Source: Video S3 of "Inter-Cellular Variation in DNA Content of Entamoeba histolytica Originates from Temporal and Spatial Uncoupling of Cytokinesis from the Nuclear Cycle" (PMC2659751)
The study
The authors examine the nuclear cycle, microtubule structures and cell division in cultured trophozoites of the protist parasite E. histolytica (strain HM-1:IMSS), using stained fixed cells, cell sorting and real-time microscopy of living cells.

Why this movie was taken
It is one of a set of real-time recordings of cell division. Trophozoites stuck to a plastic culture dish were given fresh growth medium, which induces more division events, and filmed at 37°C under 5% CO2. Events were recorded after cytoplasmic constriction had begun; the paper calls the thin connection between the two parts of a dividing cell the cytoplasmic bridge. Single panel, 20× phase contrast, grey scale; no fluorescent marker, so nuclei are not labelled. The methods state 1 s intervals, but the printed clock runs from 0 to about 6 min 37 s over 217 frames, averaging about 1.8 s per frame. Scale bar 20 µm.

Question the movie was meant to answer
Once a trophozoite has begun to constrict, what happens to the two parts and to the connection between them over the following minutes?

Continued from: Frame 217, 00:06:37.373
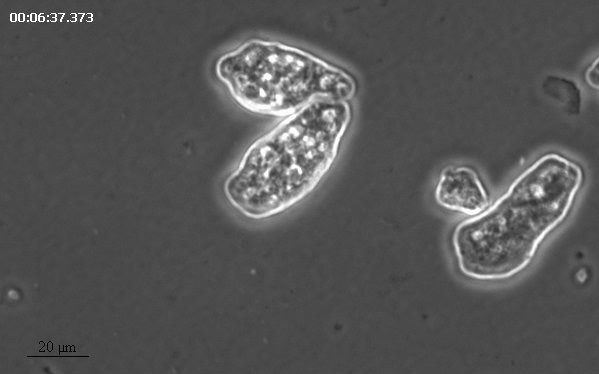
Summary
*E. histolytica* trophozoites divide on a substrate, where locomotion and cortical contraction probably supply most of the separating force. At 0:00 a bridge joins two unequal parts. The larger crawls away while the smaller stays nearly still, probably acting as an anchor; the bridge collapses into a thread by 0:31 and reaches about 90 µm by 1:54. After a recording jump from 1:57 to 3:29, a faint straight thread still spans the gap. From 4:06 the larger daughter reverses polarity. Its fronts come and go, with clear blebs filling with granules as the rear contracts, consistent with pressure-driven flow through weak cortex. A neighbouring amoeba reaches the thread by about 4:22 and crosses it, yet the thread still runs straight from the smaller daughter until about 4:54; it is lost from view at 4:55–4:57. The larger daughter turns toward its sister after about 5:08, touches her by 5:35, and the boundary between them disappears by 5:36–5:38. The joint body competes among four arms, selects one front by 5:53, and ends as one amoeba about 50 µm long at 6:37. No neighbour visibly cuts the bridge or brings the daughters together.

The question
The movie answers the question in large part. The two parts separate widely, but division does not end in two lasting cells: they rejoin and move as one. The 0:00–1:57 frames show the bridge stretching; 3:29–4:54 show it persisting, thin and straight, for most of that time beneath or beside other cells at its far end; 4:56–5:33 show the return with no traceable thread; 5:35–5:43 show the junction opening; and 5:53–6:37 show coordinated behaviour without an internal boundary. The thread's disappearance about 40 s before contact is not a focus change, so breakage is likely, but no snap or recoil was recorded and a thinner remnant could go unseen. Reunion could therefore be fusion after severing or reopening of an invisible remnant. The 1:57–3:29 gap is less damaging than it looks, because the thread is there on both sides of it.

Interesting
1. The sisters merge within seconds of contact, whereas two other amoebae press together for 20 s and the small neighbour touches longer without merging. An unseen remnant, a membrane site left by the bridge, or sister recognition could explain this. Confidence is moderate, from one event. Membrane dye with high-resolution imaging would show any thread; laser-cutting it before contact would test whether it is needed.

2. An amoeba lies across the thread for more than 20 s without visibly severing it, whereas in another recording of this set a helper pushes through a thicker bridge and separates the daughters within about 10 s. A thin thread may slip under a crawling cell, or the crossing may have weakened it so that it failed later. Confidence is high for the crossing, low for its effect. Side-view imaging of many crossings would test this.

3. The thread stays straight while the larger daughter reverses and returns, so it may shorten by elasticity or contraction, or be rooted at that cell's rear. Tension or a sister cue could guide the return, but chance is possible because its fronts often switch. Confidence is low. Tracking the thread's root with a membrane marker, and comparing return paths with and without a cut thread, would separate these. A live nuclear marker would show whether reunion creates a multinucleate cell.

